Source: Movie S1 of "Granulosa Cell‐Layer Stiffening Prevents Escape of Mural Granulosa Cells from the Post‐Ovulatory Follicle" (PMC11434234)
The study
The authors grow mouse ovarian follicles in culture to the pre-ovulatory stage (about 500-550 µm), add the ovulatory hormone hCG, and ask what determines whether mural granulosa cells (mGCs, the cells that later form the corpus luteum) stay in the follicle once it is opened.

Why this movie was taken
It is part of the basic description, with no gene knockdown. Cultured follicles from Kunming mice are pierced once with a microneedle, then pressed on the surface with the non-needle tip, by an operator blinded to group. Images appear to be ordinary stereo-microscope views, with no fluorescent marker. Panels sit side by side, labelled H plus a number: hours after hCG addition. The paper used H0 (before hCG), H1, H6 and H10; at least three panels are laid out, but their labels are only partly visible in the frames checked, so which times are shown is unsure. Panels may appear and disappear through editing transitions. Scale bars 200 µm. Frame interval and playback speed are not given.

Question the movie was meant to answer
When a follicle is punctured and pressed, do mGCs come out, and does this depend on the time since hCG was added?

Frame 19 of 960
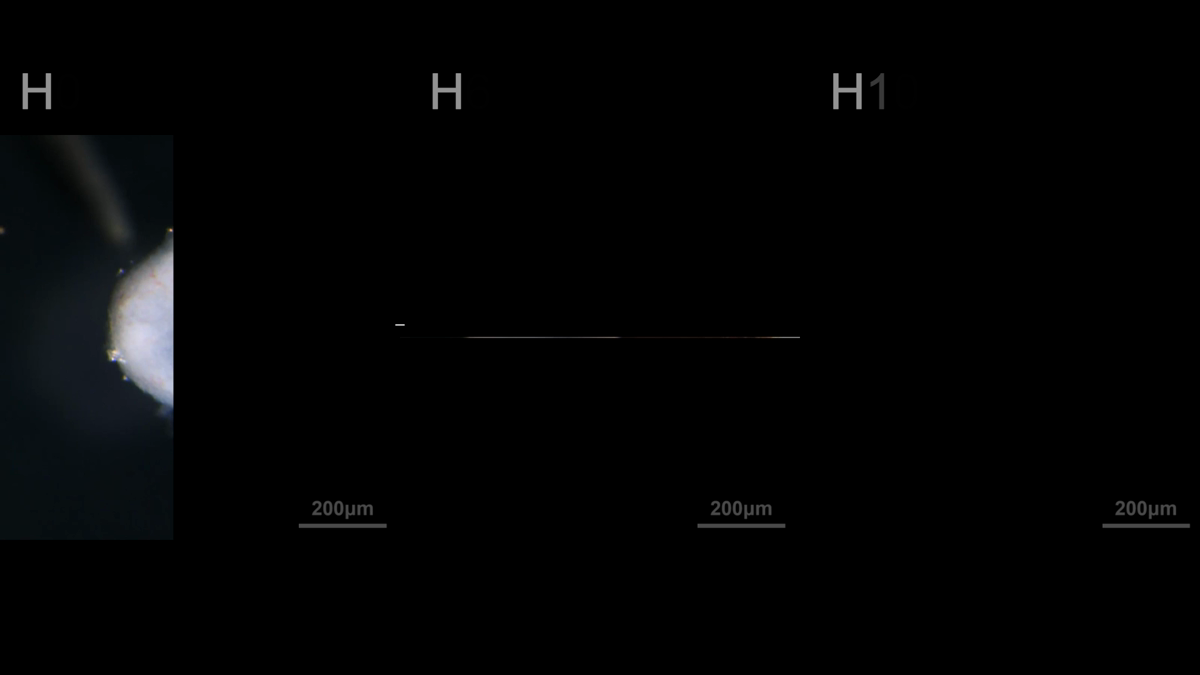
A pre-ovulatory mouse follicle is a pressurised, fluid-filled ball. Several layers of mural granulosa cells (mGCs) line its wall inside a basement membrane and theca, and a cumulus-enclosed oocyte sits at the cavity. In vivo, the LH surge acts on LH receptors on the mGCs, which relay the signal to the cumulus through EGF-like factors. The oocyte matures, the cumulus expands and the wall is weakened at the apex, until the follicle ruptures roughly half a day later. The rupture has to be selective: the oocyte complex leaves, while the mGCs stay behind to become luteal cells.

Here hCG stands in for LH, and a needle hole replaces natural rupture. Pressing then drives the contents toward the hole, testing whether mGCs are held to one another and to the wall firmly enough to resist expulsion, and whether that hold changes with time after hCG.

For now, only part of one follicle is revealed. Its visible wall is rounded and its tissue dense and opaque, with no obvious mass of cells outside, so this side looks intact; a tool lies close by. Puncture cannot be judged yet. The third panel's label seems to be resolving into H10, late in the hCG response; the other two times remain unreadable.

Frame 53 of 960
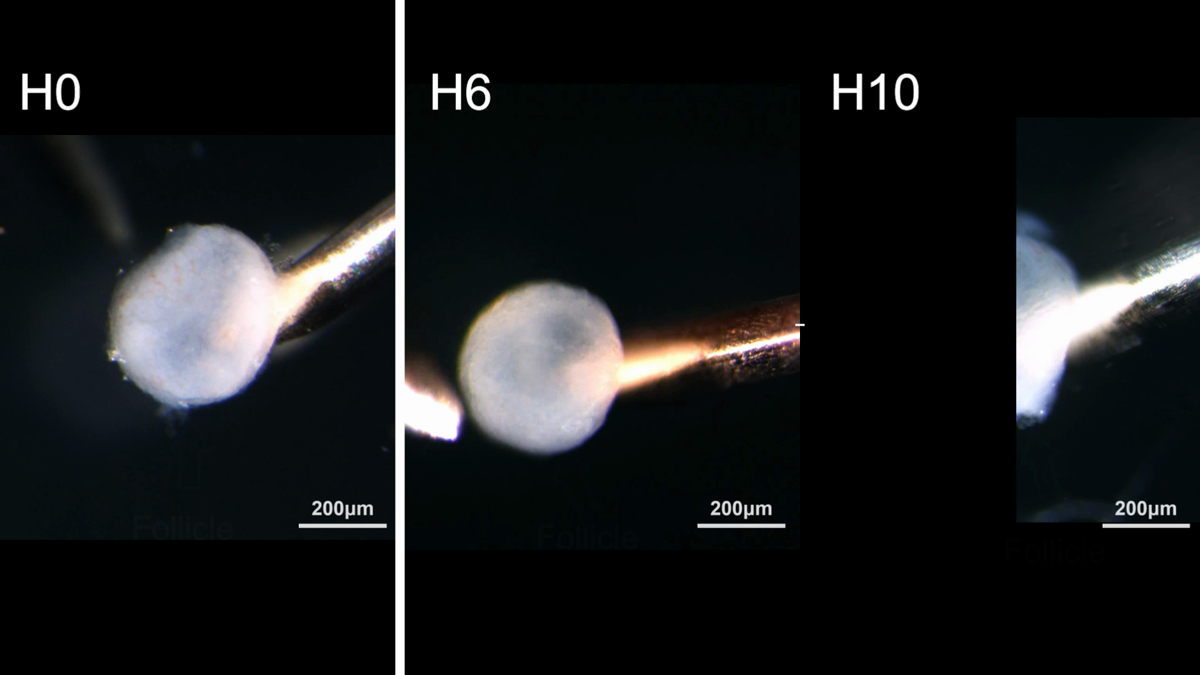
The comparison now spans the hCG response: H0 before the hormone, H6 midway and H10 probably close to rupture, since mice usually ovulate about 12 hours after hCG. H1 is not shown. In other work, by H6 mGCs have relayed the signal through EGF-like factors and cumulus expansion is under way.

The H0 and H6 follicles both hold a smooth, rounded shape and do not move over this interval, so their walls still contain the tissue and fluid. A greyer patch inside each is probably the antrum, seen through the opaque mGC layers. A tool meets the wall of each without an obvious dent, but whether its tip has entered is unclear. No cell mass emerges; the few specks on the H0 surface are probably residual outer tissue.

The outward similarity at H0 and H6 says nothing yet about how firmly mGCs are held. The H10 follicle is only partly revealed, so its slightly uneven edge cannot be interpreted.

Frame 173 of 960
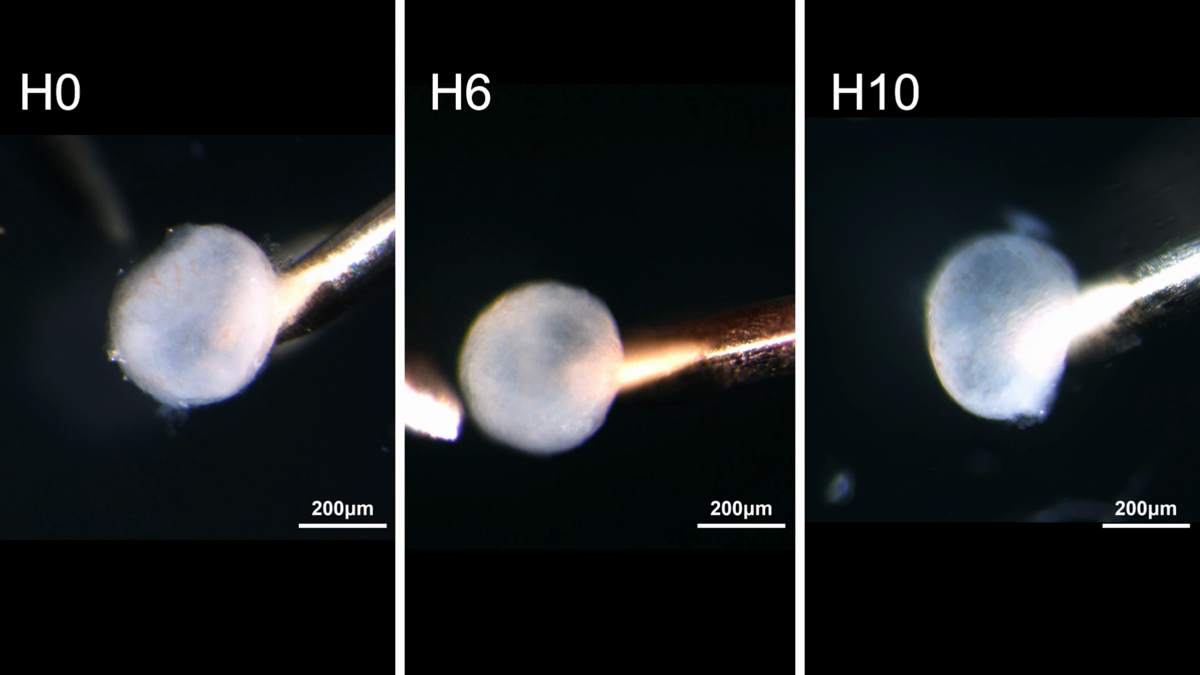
All three follicles are still holding their contents, and the H10 follicle can now be seen whole. Its outline is less round than the other two: the side meeting the tool is flattened and drawn into a blunt corner. Late in the hCG response, proteases and a loosening theca probably make the wall more pliable, but tool contact, partial fluid loss or simple variation between follicles could give the same shape, and glare hides the contact point.

A small ragged fringe sits at that corner and a wisp of tissue lies on the opposite side. Neither grows, so they are more likely leftover theca or stroma than mGCs being expelled. A darker interior, probably the antrum, still shows through the wall.

Nothing moves at H0 or H6 either. The footage is probably held still while the follicles are labelled, so this calm is a baseline, not evidence that mGCs resist expulsion.

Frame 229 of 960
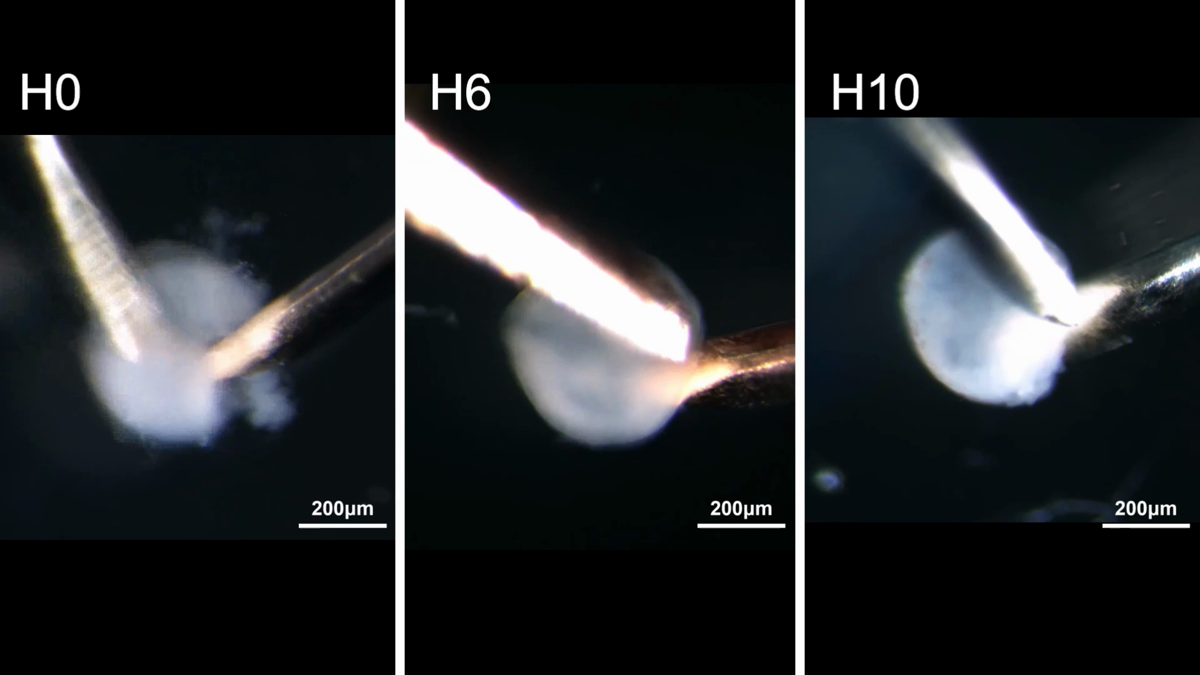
The H0 follicle starts to release tissue in bulk when its needle is moved, not simply when it is pressed. While the needle stays in the wall, the first deep presses fold the body almost in two, yet only faint wisps appear on the far side. The needle is then pulled clear and set back at a new angle, and a loose, cloudy tuft now lies outside the wall beside it. The needle was probably plugging its own hole, so mGCs could be squeezed out once it opened, although some of the tuft could be cumulus cells or outer tissue. The H0 body rounds up between presses, as the others do, so elastic recovery at this stage does not distinguish the follicles.

At H6 the needle is also briefly withdrawn under load, and only small specks show on that edge. As the pressing tool backs off the opposite side, however, the wall clings to it and is drawn out into a cone that relaxes only partly, so the wall may be weakened or torn there. The H10 wall dimples and rounds up without a new clump, but its needle never leaves the contact point. Stronger mGC retention after hCG is possible; a plugged hole or unequal force could also explain the difference.

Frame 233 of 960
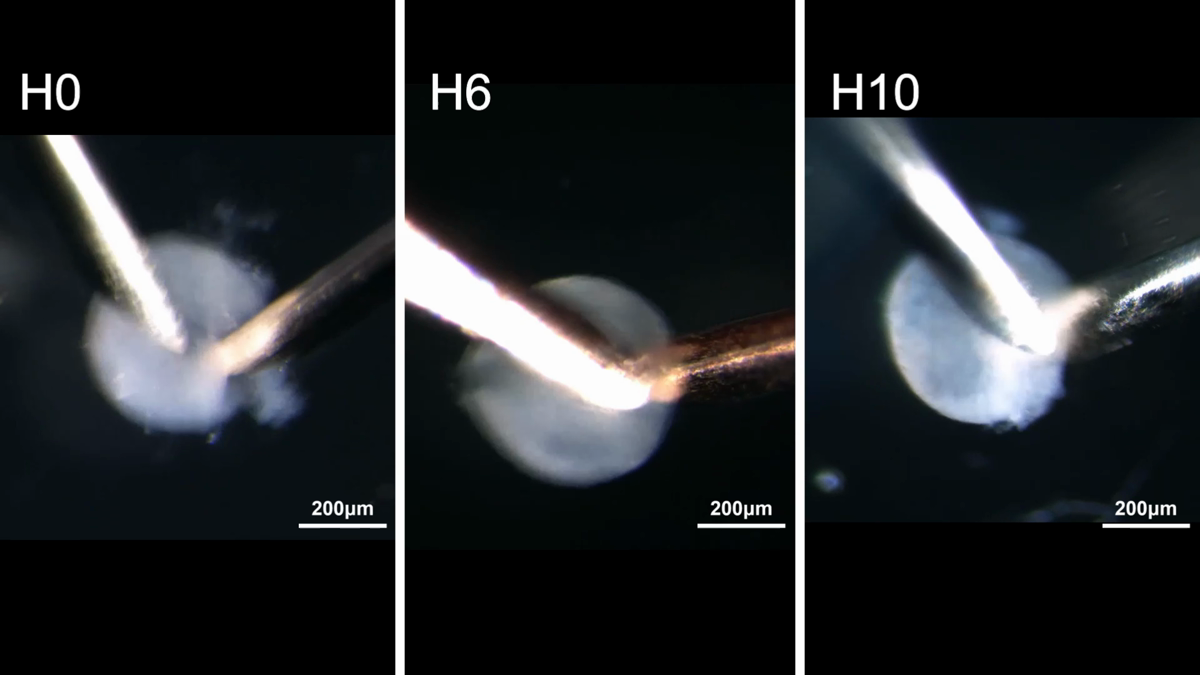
The H0 follicle keeps its shed tissue outside while the tool stays on it: the cloudy tuft by the needle and the wisps on the far side remain, with little clear growth. Tissue loss is therefore not reversed when the load shifts, as expected if weakly held mGCs have detached.

The H6 follicle, pressed again, points outward at the place where the tool had drawn its wall into a cone, and the tip of that point becomes slightly ragged. Pressing raises the internal pressure, so this is probably a weak spot where the wall bulges or a little tissue begins to leak; defocus leaves the choice open. No mass appears beside its needle.

The H10 follicle spreads into a broader disc as the tool bears on it near the needle, as a soft, fluid-filled ball should. Its ragged edge and small wisp resemble the earlier fringe more than fresh outflow. Retention of mGCs probably depends on cell–cell or cell–matrix adhesion, though unequal force or hole size remains possible.

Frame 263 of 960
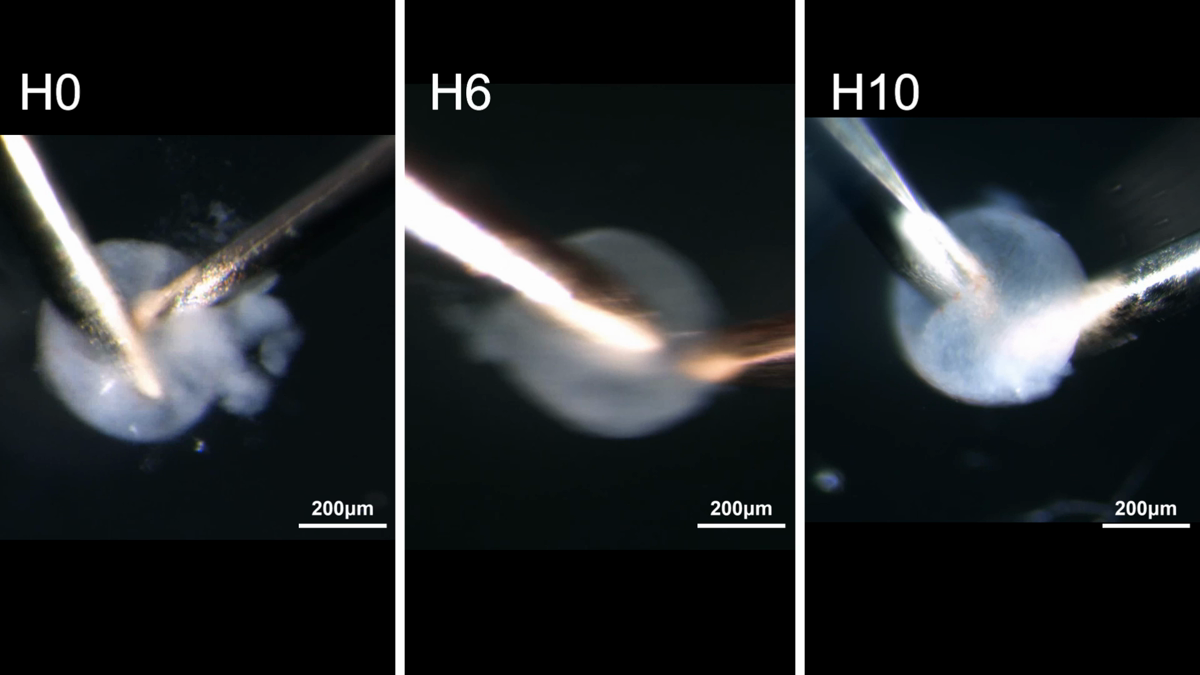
The H0 follicle is now losing tissue in bulk, while the H10 follicle keeps its contents under repeated pressing. The H0 needle is first pulled out across the tuft and set down again on the body, which probably opens the hole further. The tuft then grows little at first, but under the later presses it surges into a lobed, cloudy mass covering roughly 0.07 square millimetres in this view, nearly twice its earlier area. Its volume makes mGCs the likeliest source, since they form most of the follicle's cellular lining. The cells leave as clumps rather than a fine suspension, so some cell–cell contacts probably survive while attachment to the remaining lining or wall fails. The main body stays rounded, so the outer wall does not collapse as cells escape.

When the tool lifts from H10, the follicle shows a nearly complete round outline, and further presses add no mass; its fringe and wisp barely change. This fits stronger mGC retention after hCG, though a needle plugging the hole could look the same.

At H6 a small lobed clump, less than 100 µm across, now stands in focus at the tip of the cone where the tool had pulled the wall. A little tissue has therefore probably leaked there, most likely mGCs, although outer tissue is possible.

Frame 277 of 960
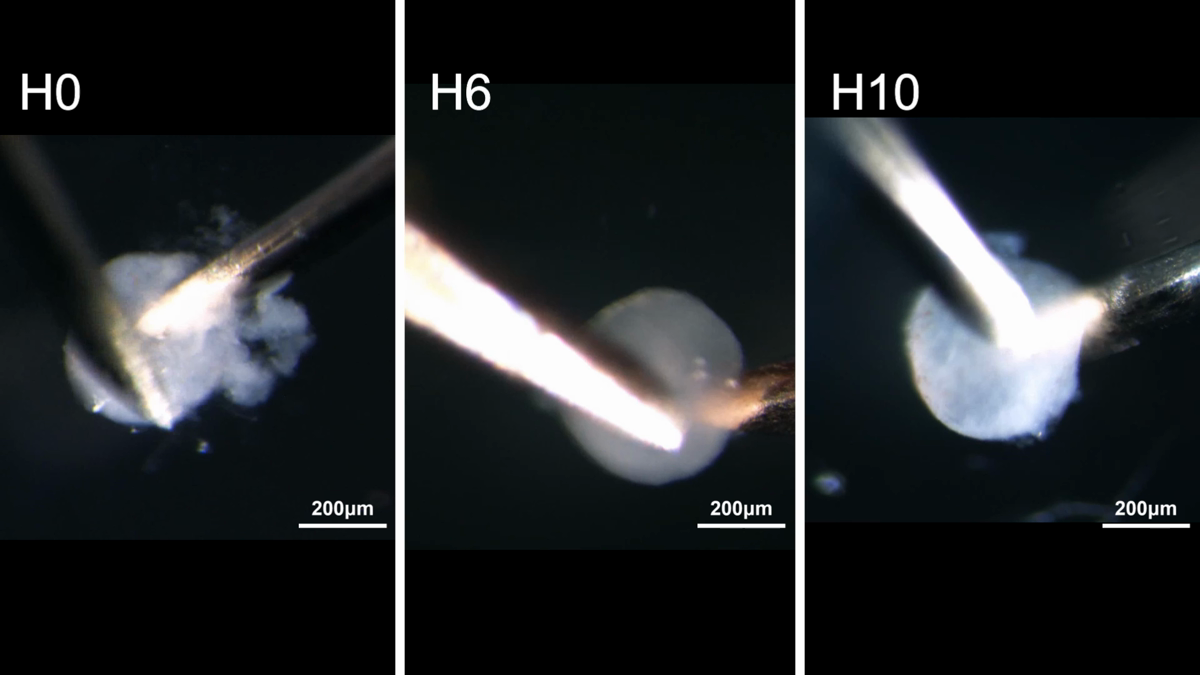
The H6 follicle still keeps nearly all of its lining under load, with only its small clump outside. With the tool lifted, the body rounds up and the clump comes into focus as a small tapering tag beside a thin strand, at the margin away from the needle. Neither was there before pressing, and the tag sits where the tool had drawn the wall into a cone. A small leak of mGCs through a weak or torn spot is therefore likelier than an old remnant of theca or stroma, although the strand may be fibrous. The tag does not swell with pressing as the H0 tuft did; the tool then covers it again.

The H0 follicle adds little new tissue. Its lobed mass stays together and moves slightly with the body under a renewed press, so the expelled cells probably still cohere. The body now looks less round, which qualifies my remark that it stays rounded: lost volume or the current squeeze could explain this.

The H10 follicle is pressed close to the needle several times without a new clump, further supporting retention late after hCG, provided its puncture is open.

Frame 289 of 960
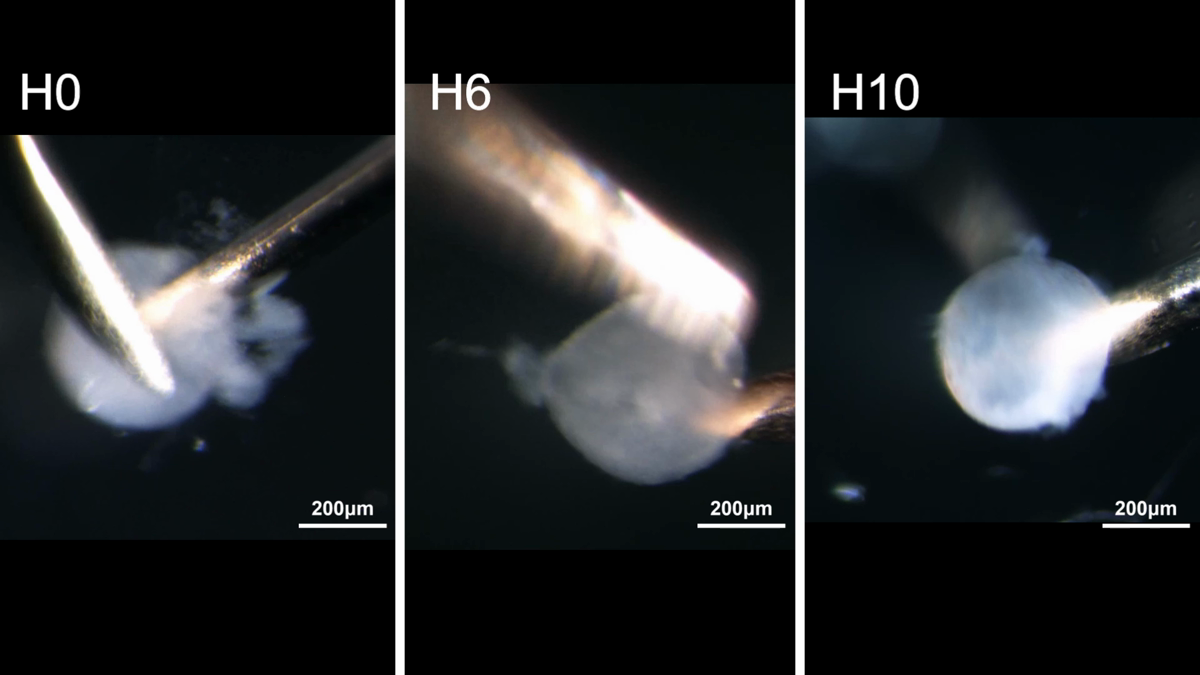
The H6 and H10 follicles go through another full press and release without losing clearly more tissue, so their mGC linings remain held under repeated load. Under the tool, the H6 follicle spreads into a broader disc, as a soft, fluid-filled ball should when flattened, then narrows as the load shifts. Pressing must raise internal pressure, yet no clump appears by its needle. Its side clump stays at the wall during the press and reappears beside its strand at much the same size, so the small leak there is not being fed steadily; the cells in it may be held back by those still inside.

The H10 follicle widens and flattens against the tool too, then becomes nearly circular on release; its fringe and wisp do not grow.

At H0, the expelled mass neither grows noticeably nor disperses, so its cells probably still cohere. The visible body looks rounder again, so the squeeze, more than lost volume, probably explains the less round shape I noted. Outflow may have paused because the loosest mGCs have already left, or because this press is gentler.

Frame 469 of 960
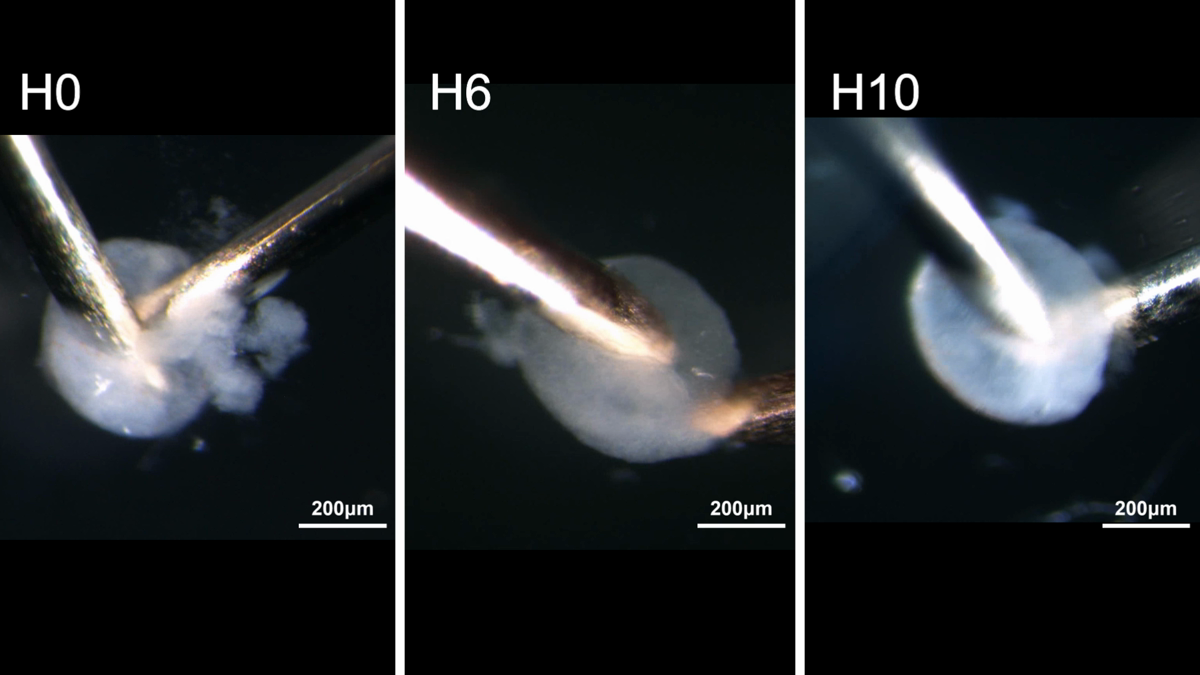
All three follicles have now released some tissue, but the amount falls with time after hCG: a large lobed mass at H0, a small clump at H6 and only two faint tufts at H10. The H10 tufts appear in the last press before the footage is held still. Each is under about 100 µm, and they lie on either side of the needle, where nothing stood before, so a little tissue has probably been forced out around it. That makes a completely sealed hole less likely, although the needle still sits in it and may partly block it. The authors outline the H0 and H6 material as "released mGCs" and leave the H10 tufts unmarked, so their identity is less sure.

The H6 clump looks fuller under the latest press, although tilt and focus also changed; its thin strand could still be fibrous. After the opening moments the follicles stay still, probably because the footage is frozen for labelling, so this calm adds no evidence of resistance.

A gradual change between H0 and H10 would fit hormone-induced changes in adhesion or matrix. In mouse ovaries, focal adhesion kinase is more strongly phosphorylated 4 hours after hCG [PMC5805282]. One follicle per time, pressed by hand, cannot exclude differences in force or hole size.

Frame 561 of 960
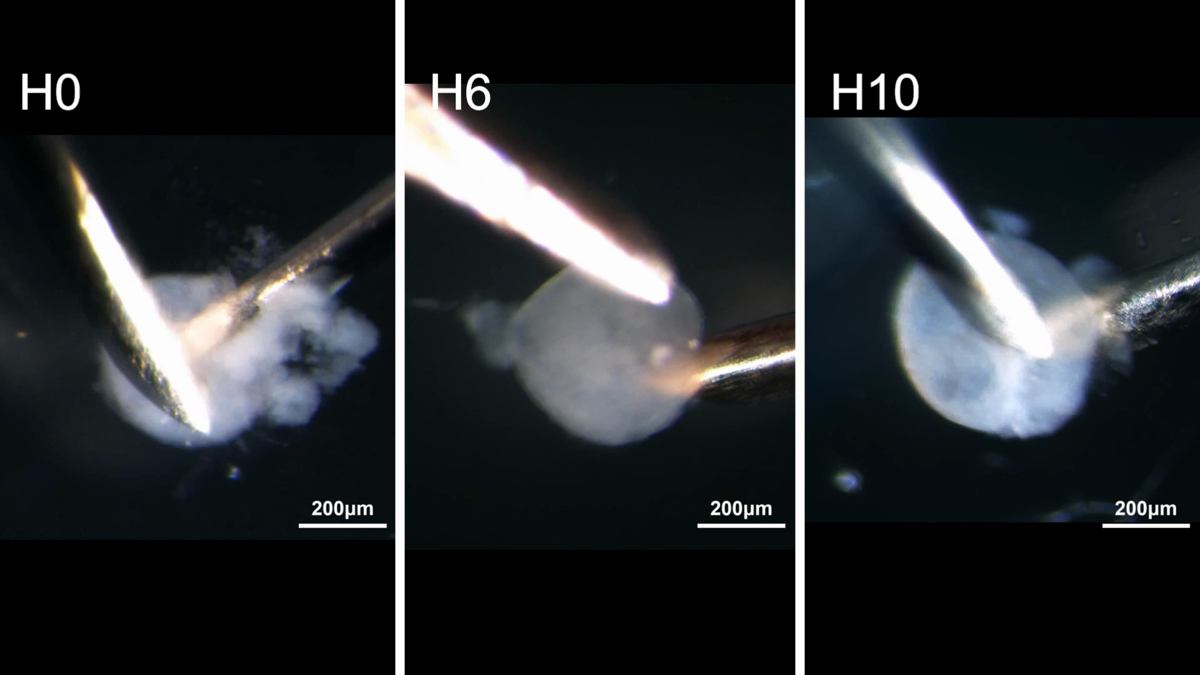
Repeated pressing keeps emptying the H0 follicle, while the H6 and H10 follicles give up little or nothing more. At H0 the released mGC mass changes little at first, then expands over the later presses by roughly a third in visible area, into a wider, lobed sheet along and beside the needle. The unhormoned lining therefore still had weakly held cells, which argues against my suggestion that outflow paused because the loosest mGCs had already left. The cells still come out as joined clumps, so attachment to the remaining lining probably fails before all cell–cell contacts do.

The H6 follicle spreads under each press and becomes nearly circular when freed, but its small clump and strand stay about the same size. The fuller look I noted was thus probably pressing or tilt, and release there seems to have stopped early.

At H10, the body rounds and flattens with the load, and the two small tufts flanking its needle persist without clear growth. Continued loading therefore widens the H0 difference, as expected if hCG strengthens mGC retention, though unequal force, hole size or the needle still in the hole remains possible.

